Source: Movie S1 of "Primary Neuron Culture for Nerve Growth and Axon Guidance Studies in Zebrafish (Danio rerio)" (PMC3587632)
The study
The authors dissect neural tissue from zebrafish embryos, dissociate it, plate the cells on coated or plain coverglass, and test whether the cultured neurons can be used for assays of axon growth, guidance and calcium signalling.

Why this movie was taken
It is part of the basic description of the spinal neuron cultures. It shows a live growth cone, the expanded tip of an axon, of a dissociated spinal neuron, by differential interference contrast (DIC) microscopy in a single greyscale panel. There is no fluorescent marker, and no drug or guidance cue is mentioned. The basic cultures were on laminin-coated coverglass from 20-somite-stage embryos, but the stage, strain and substrate are not stated for this movie. Other cell types are also present in these cultures. The printed clock is in seconds and runs from 0 to 985 (about 16 min), in 198 frames, so about 5 s apart. No scale bar is shown.

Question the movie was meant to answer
What do the growth cone and its filopodia and lamellipodia look like in these cultures, and how, if at all, do they change over time?

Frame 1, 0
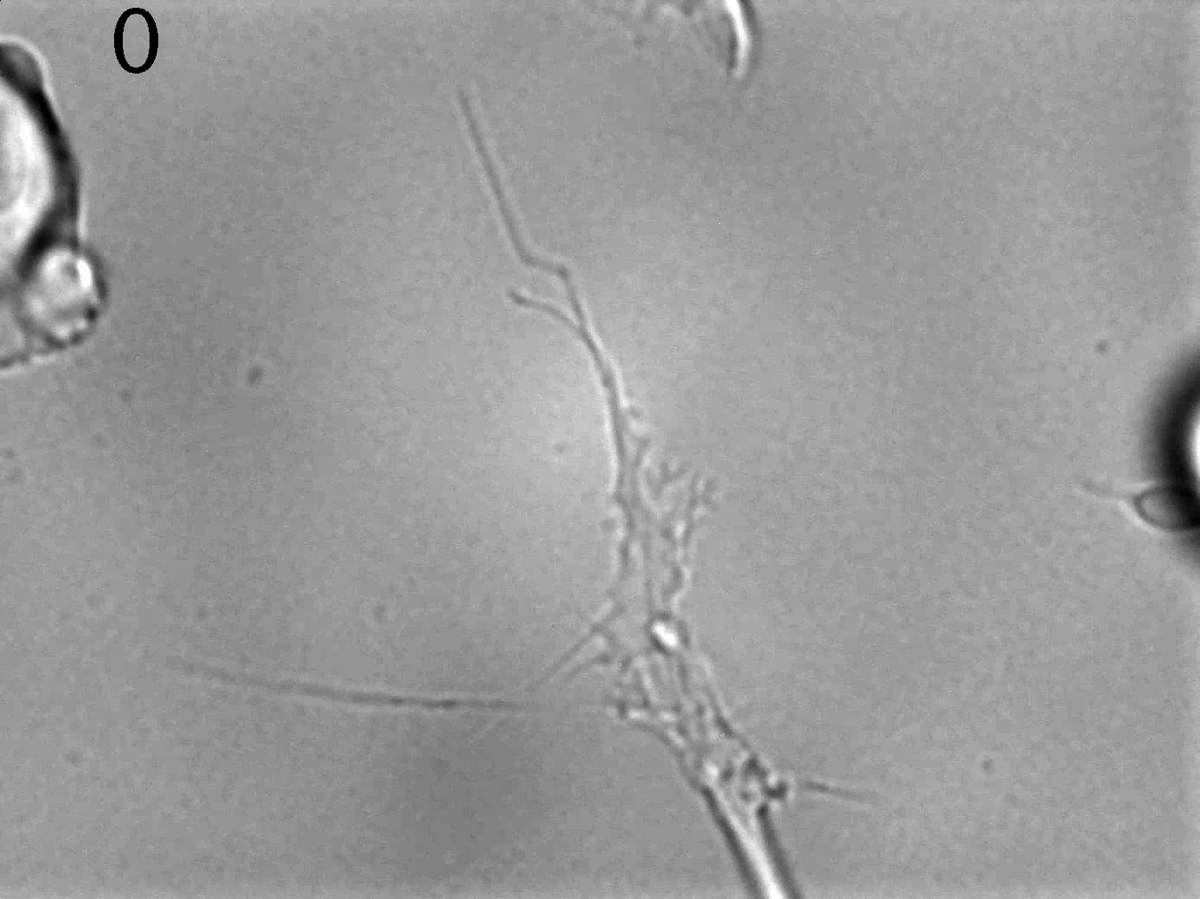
The axon of a dissociated zebrafish spinal neuron ends here in a growth cone, the motile structure that steers and extends it. From work on other growth cones, bundled actin supports the finger-like filopodia and branched actin networks the thin lamellipodial veils between them. Actin assembles at the leading edge while myosin II helps pull it rearward; adhesions to the substrate resist that flow, letting the cone pull and microtubules and organelles move forward from the axon. DIC shows none of these molecules, only gradients in optical path from thickness and refractive index. With no stated cue or drug, the movie tests how these protrusions behave on their own.

At this moment the cone is spread and elongated, with protrusions in several directions. The thick axon shaft widens into a granular region, probably organelle-rich, and then into a thin, ragged veil. Ahead, the cone tapers into a long process that forks into a short branch and a longer, kinked one; the kink may mark an adhesion point, though a single frame cannot show that. A very long filopodium reaches out from one flank, with shorter ones beside it and another near the axon neck. No neighbouring cell visibly touches the cone, so these protrusions appear to be exploring open substrate. Whether each is growing, stable or retracting is still unknown.

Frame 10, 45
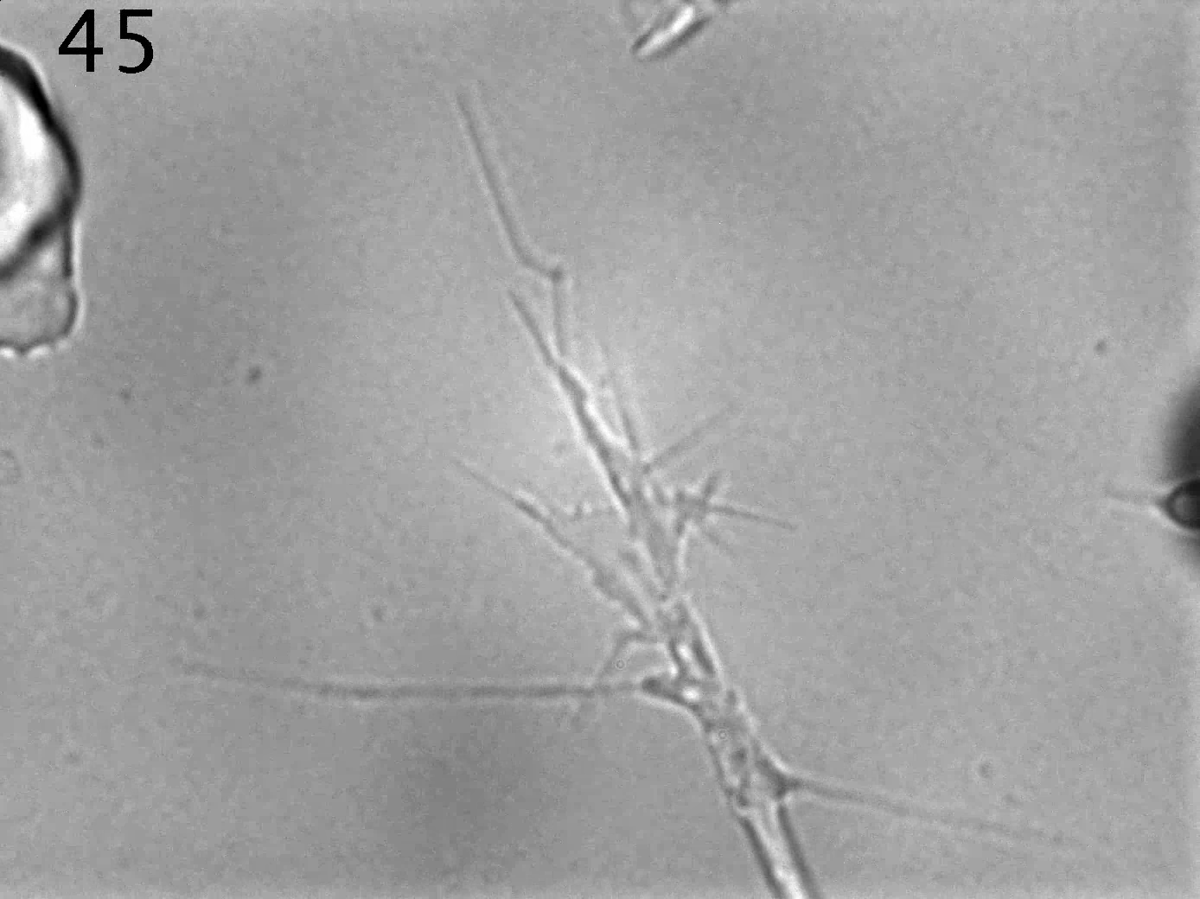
The growth cone is rebuilding its edge within seconds while several of its outer contacts hold. Behind the fork, the thick leading process first thins to a thread as the ragged veil draws back, then cytoplasm or veil advances again along the short branch, which straightens and thickens. Such a quick reversal suggests a shifting balance between actin assembly and rearward pull, though DIC cannot show which changed.

The kink and far tip of the longer branch barely move, supporting the earlier idea of an adhesion there. The long flank filopodium likewise keeps its tip in place but straightens as its base shifts toward the axon, as expected if it is anchored and under tension.

Meanwhile the neck filopodium lengthens steadily to several times its starting length, probably by actin polymerisation at its tip. New filopodia radiate from the front, and a branched protrusion extends from the flank as the central cone narrows. The cone is therefore redistributing its protrusions, with no clear net advance.

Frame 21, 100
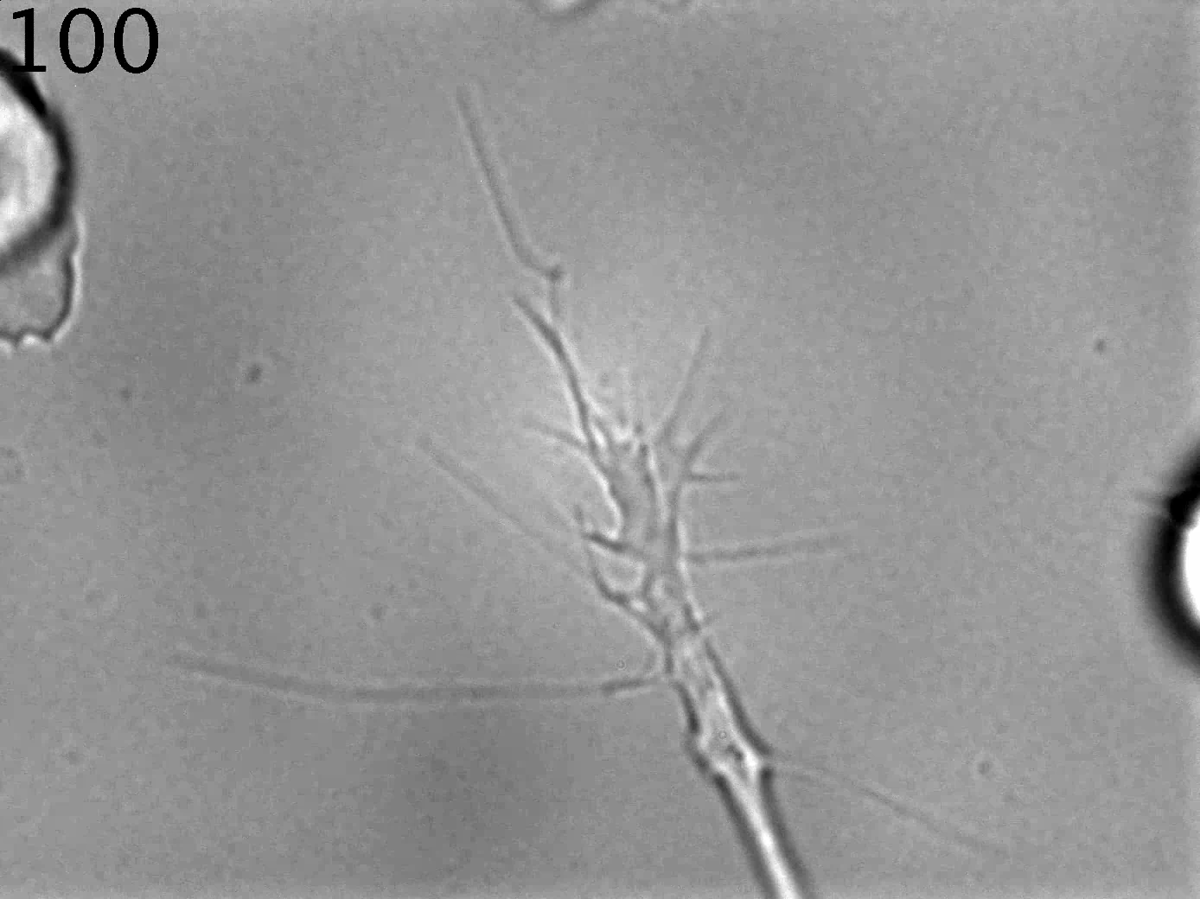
The growth cone is trading protrusions on its sides while its rear takes on a more axon-like shape. The neck filopodium stops growing, then shortens; its broad base thins and its shaft bends, suggesting lost tension as rearward pull or disassembly outpaces tip assembly.

The branched flank protrusion collapses over about half a minute, and a long, straight filopodium then extends from the same side. On the opposite side, one filopodium lengthens while its base slides back along the cone, as coupling to retrograde actin flow could produce. The veil withdraws from the leading process as a fan of new filopodia forms beside it, so the earlier refilling was temporary.

The kink and far tip still hold, strengthening the case for adhesion, as does the long flank filopodium's tip despite its thinner base. Behind them, the granular neck narrows and smooths, perhaps early consolidation into axon shaft, without clear net advance.

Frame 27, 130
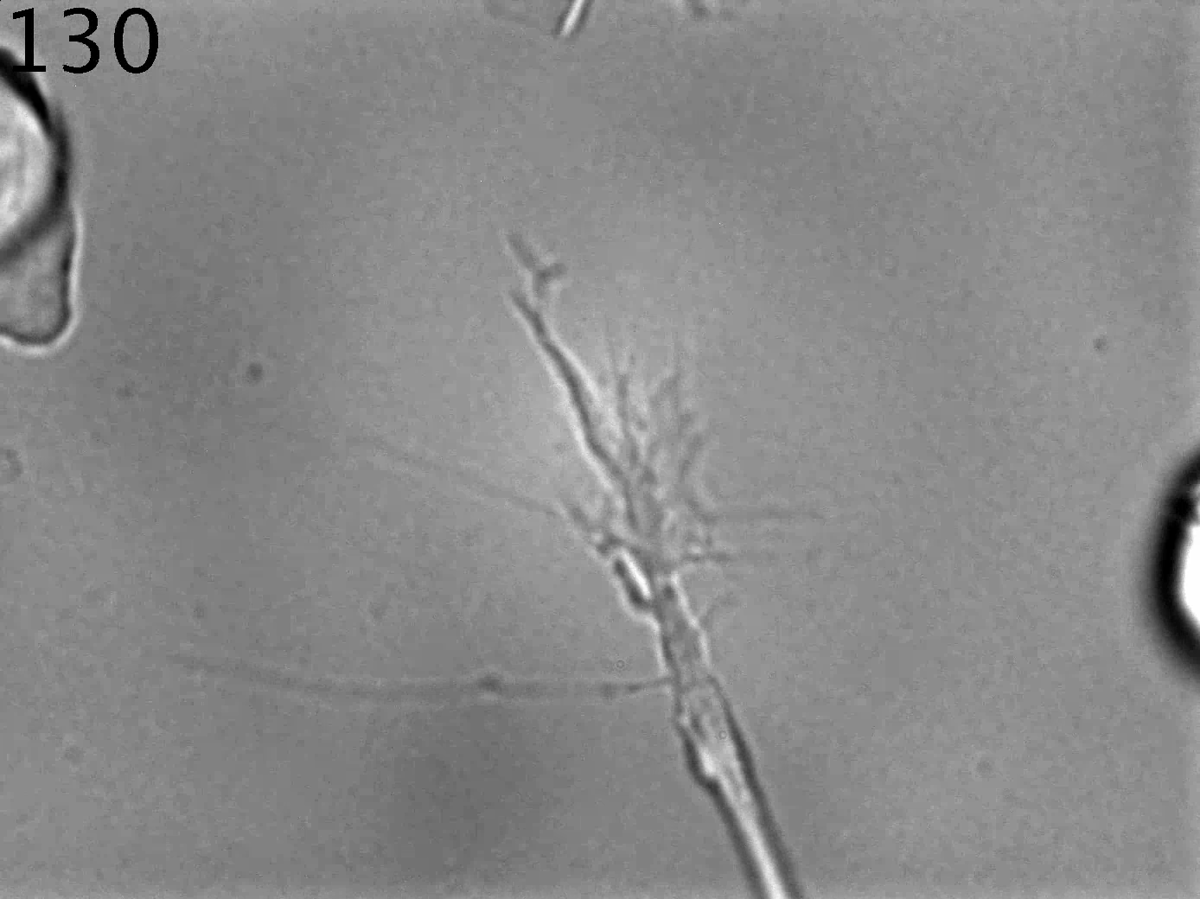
The growth cone loses two of its longest probes while renewing those nearer its body. The distal part of the leading branch shortens only slightly until clock 120, then loses about three-quarters of its length within 5 s, leaving a thicker, hooked stump at the kink. So abrupt a change, after slow shortening, fits tip detachment and elastic recoil better than gradual actin disassembly. The kink stays put, supporting an adhesion there that is stronger than the tip's.

The neck filopodium loses its visible link to the axon by 110, and its remaining curved segment fades by 130; it may have broken or lifted out of focus. The anchored flank filopodium keeps its tip, while a bead on its shaft creeps toward the cone, perhaps cargo or folded membrane carried by retrograde flow.

The veil and flank loop collapse further as a denser fan of filopodia forms in front and another extends sideways. The neck keeps smoothing, consistent with consolidation into axon.

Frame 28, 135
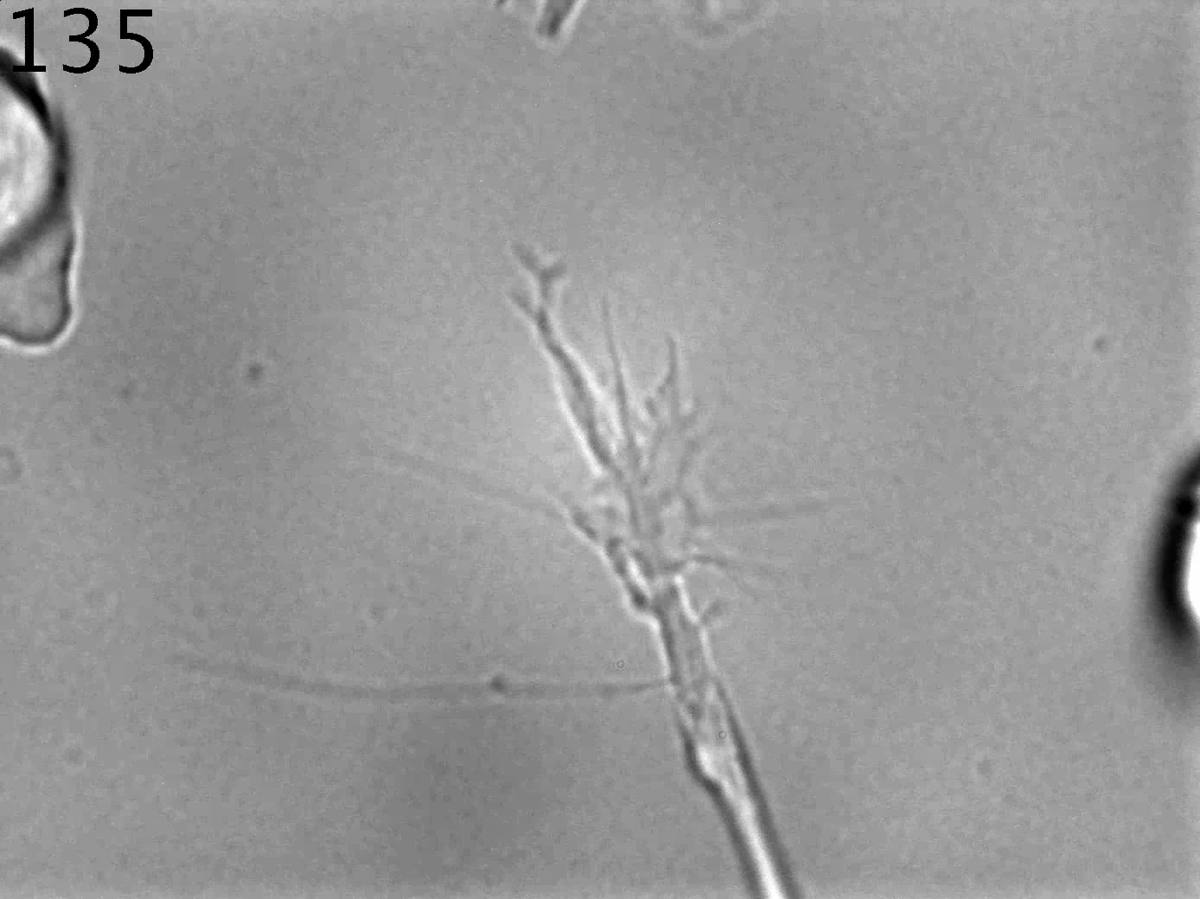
The growth cone keeps its main attachments and mostly repositions its thin probes. In the front fan, one filopodium now stands out as a long, straight spike reaching beyond its neighbours, probably through actin assembly at its tip, although a slight focus change may exaggerate the gain. On the side, the two nearly parallel filopodia diverge: one swings forward at similar length, while the other bends rearward and appears shorter and splayed. Such swinging suggests that their shafts are not firmly attached and may pivot as the actin network at their bases shifts.

The hooked stump shortens only slightly while its kink holds, so the fast recoil is over and the remaining adhesion still bears the branch. The long flank filopodium also keeps its tip, and its bead moves a little closer to the cone, continuing the rearward transport suggested earlier. The cone makes no clear net advance.

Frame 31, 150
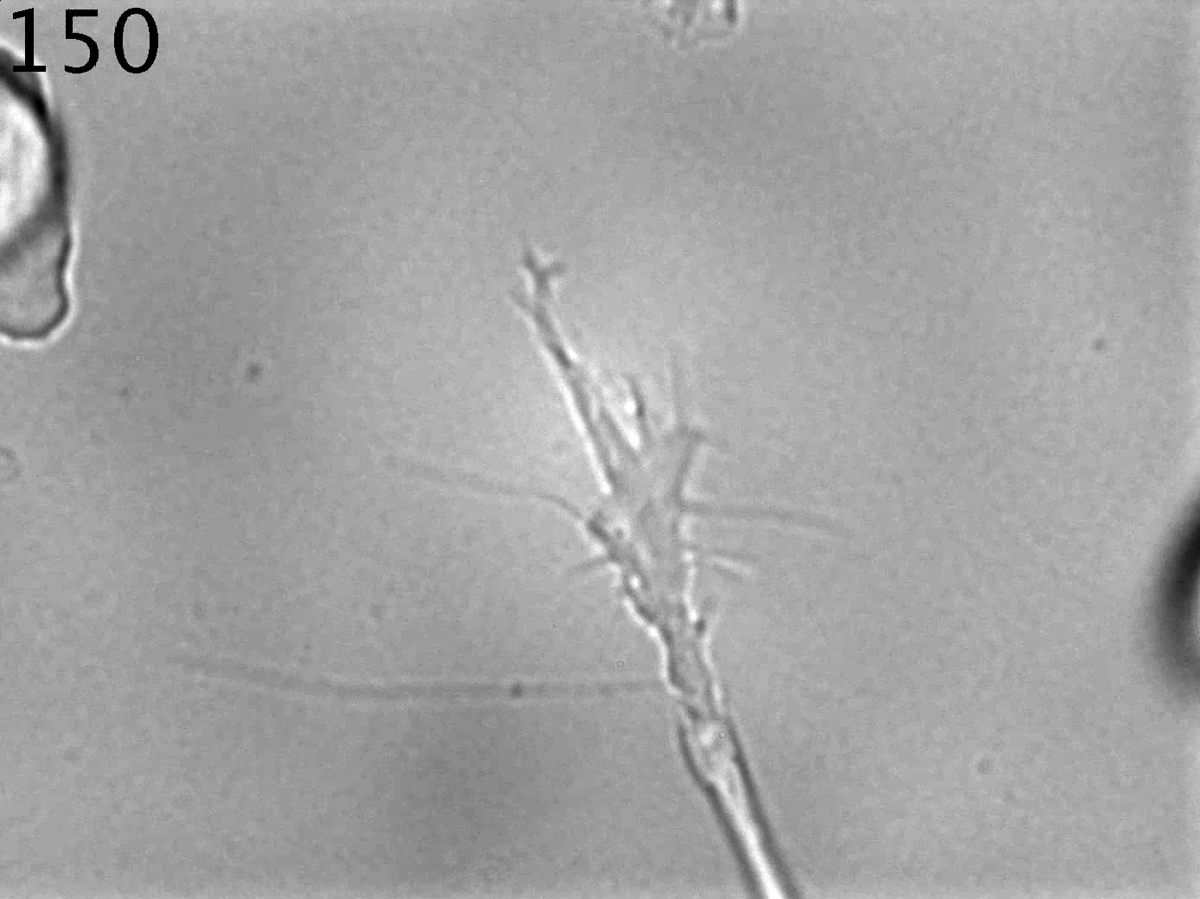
The growth cone converts part of its front from separate filopodia into a continuous veil. The long spike swings against the leading process and stops being distinct by clock 145, so it probably merged with it sideways. A thin web then bridges the leading process and the next filopodium, while the rest of the fan shortens and its gaps fill. Branched actin assembly between filopodial bundles could produce this filling, though retraction of the spikes into existing veil, or a slight focus change, may contribute.

On the side, the longer filopodium pivots rearward at nearly constant length while its neighbour shortens, so swinging does not require growth or loss. A short new filopodium appears on the opposite flank by 150.

The kink, stump and long flank filopodium's tip hold, and the bead still moves toward the cone. The neck's edges become scalloped again, so its earlier smoothing was not yet stable consolidation into axon.

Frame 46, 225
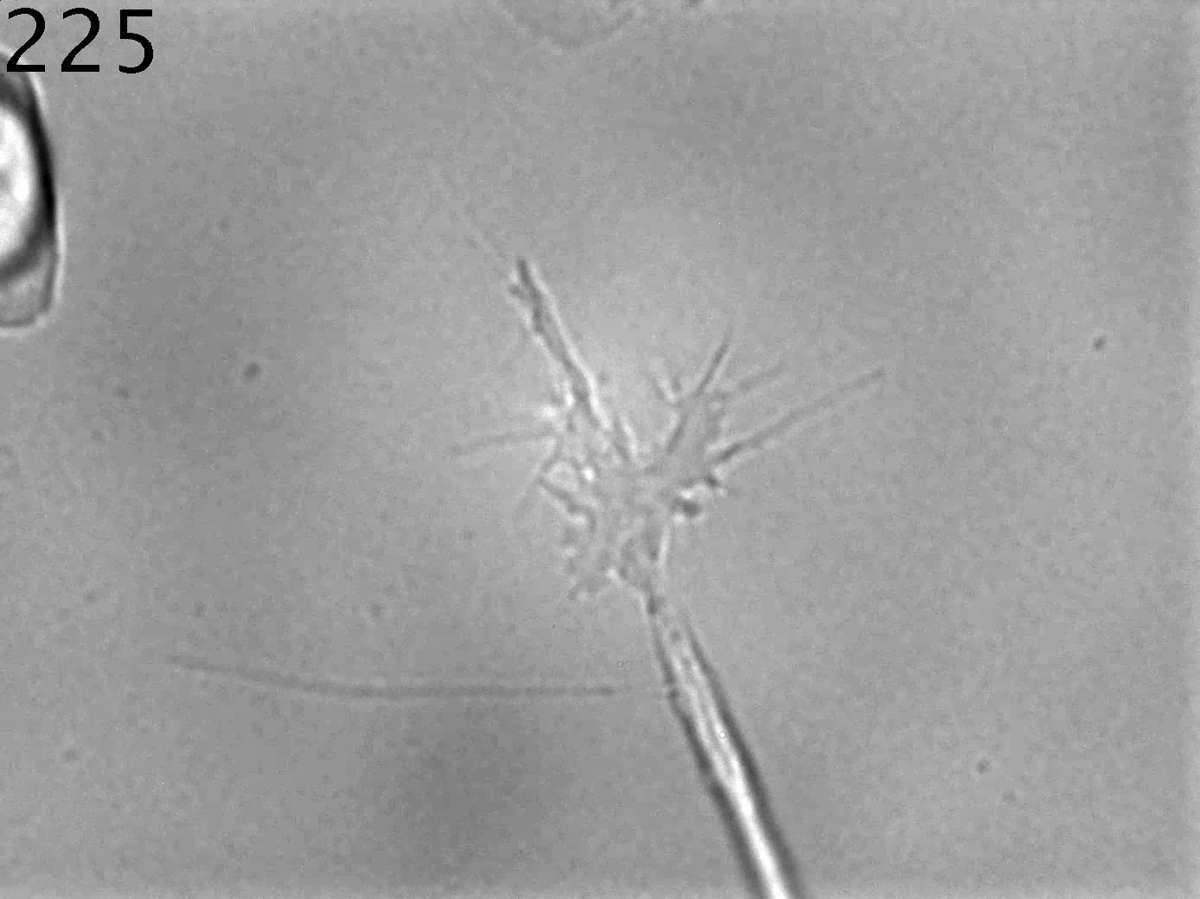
The growth cone is turning its rear into axon while its motile region gathers forward into a compact, two-lobed centre. The scalloped neck narrows and smooths progressively, so shaft-like axon now reaches well into the former cone. Veil retraction and microtubule bundling could produce this consolidation, though DIC shows neither directly. The kink region has not clearly advanced, so the cone has shortened from behind.

The long flank filopodium's bead roughly doubles its speed after 150, reaches a fixed spot on the shaft at about 185, then continues toward the axon as a fainter dot until lost near 210. A separate, thin filopodium grows rearward from the cone's flank from about 155, meets the flank filopodium at that spot by 165 and vanishes by 200. The flank filopodium's own link to the axon fades meanwhile, yet its distal shaft stays put. The fixed spot probably marks an adhesion partway along the shaft, and a faint strand may still join it to the axon.

The front web reopens, so that filling was temporary, while a ruffled veil spreads on the long filopodium's side. Opposite, a side filopodium lengthens until 200 and disappears by 210; a new, forward-angled one is long by 225. The stump's regrown tip filopodium extends until 190, then fades, leaving a faint thread.

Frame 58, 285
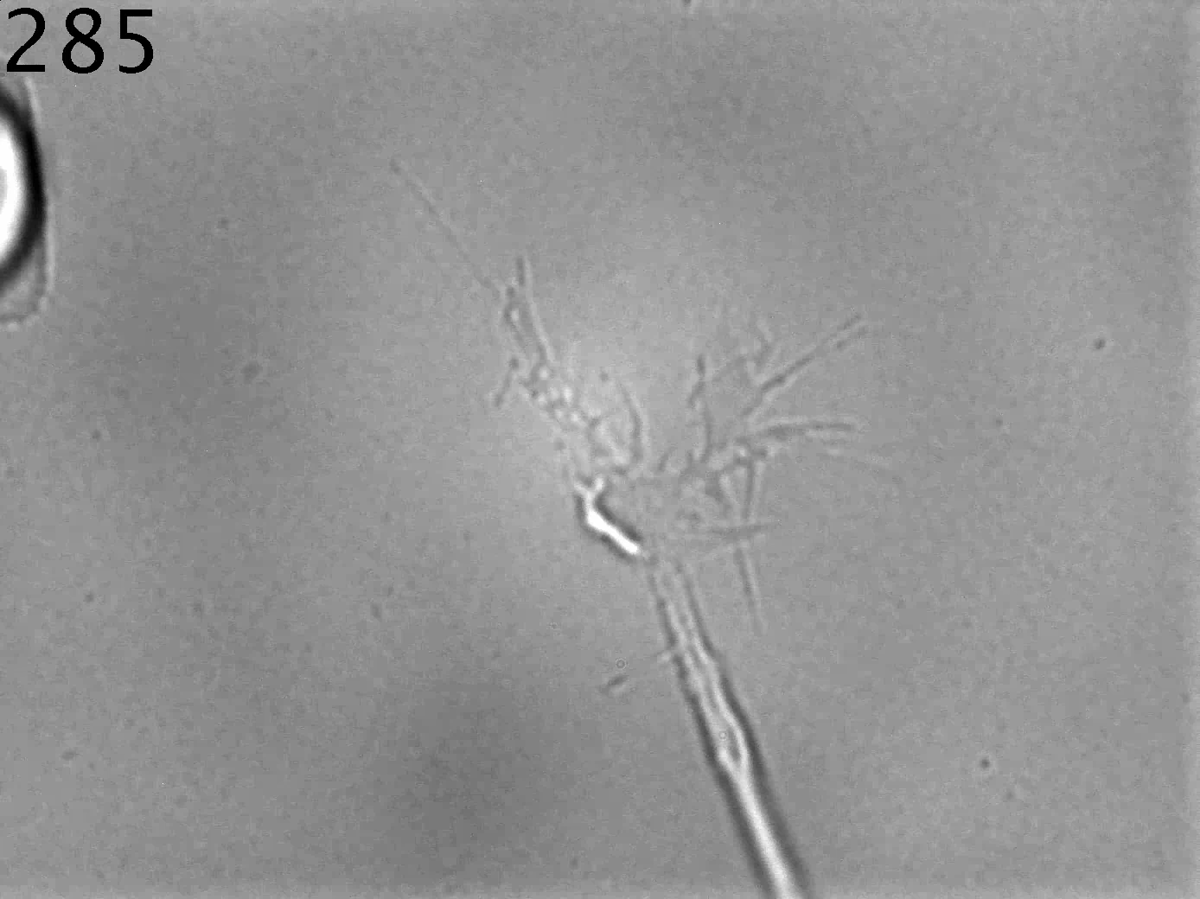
The growth cone finally loses the distal part of its old flank anchor while shifting its exploration toward the opposite lobe. The long flank filopodium holds until about 265, then withdraws from its far tip, mostly between 270 and 280, and stops at the fixed spot on its shaft near the axon. This fits tip detachment followed by recoil or rapid retraction to an inner adhesion, so the filopodium was probably still under tension. Elsewhere, adhesion proteins are found on filopodial shafts as well as tips (PMC6345628).

The stump extends a new thin filopodium steadily from about 245, probably by tip actin assembly, even as the supporting process thins and becomes beaded. The side lobe's veil breaks up into many filopodia, some newly pointing rearward by 285. Thick, refractile folds appear briefly on that side around 255–265, then on the opposite rear edge by 285, probably ruffling or collapsing veil membrane.

The axon-like neck reaches slightly farther forward, so consolidation continues without clear advance of the cone's front.

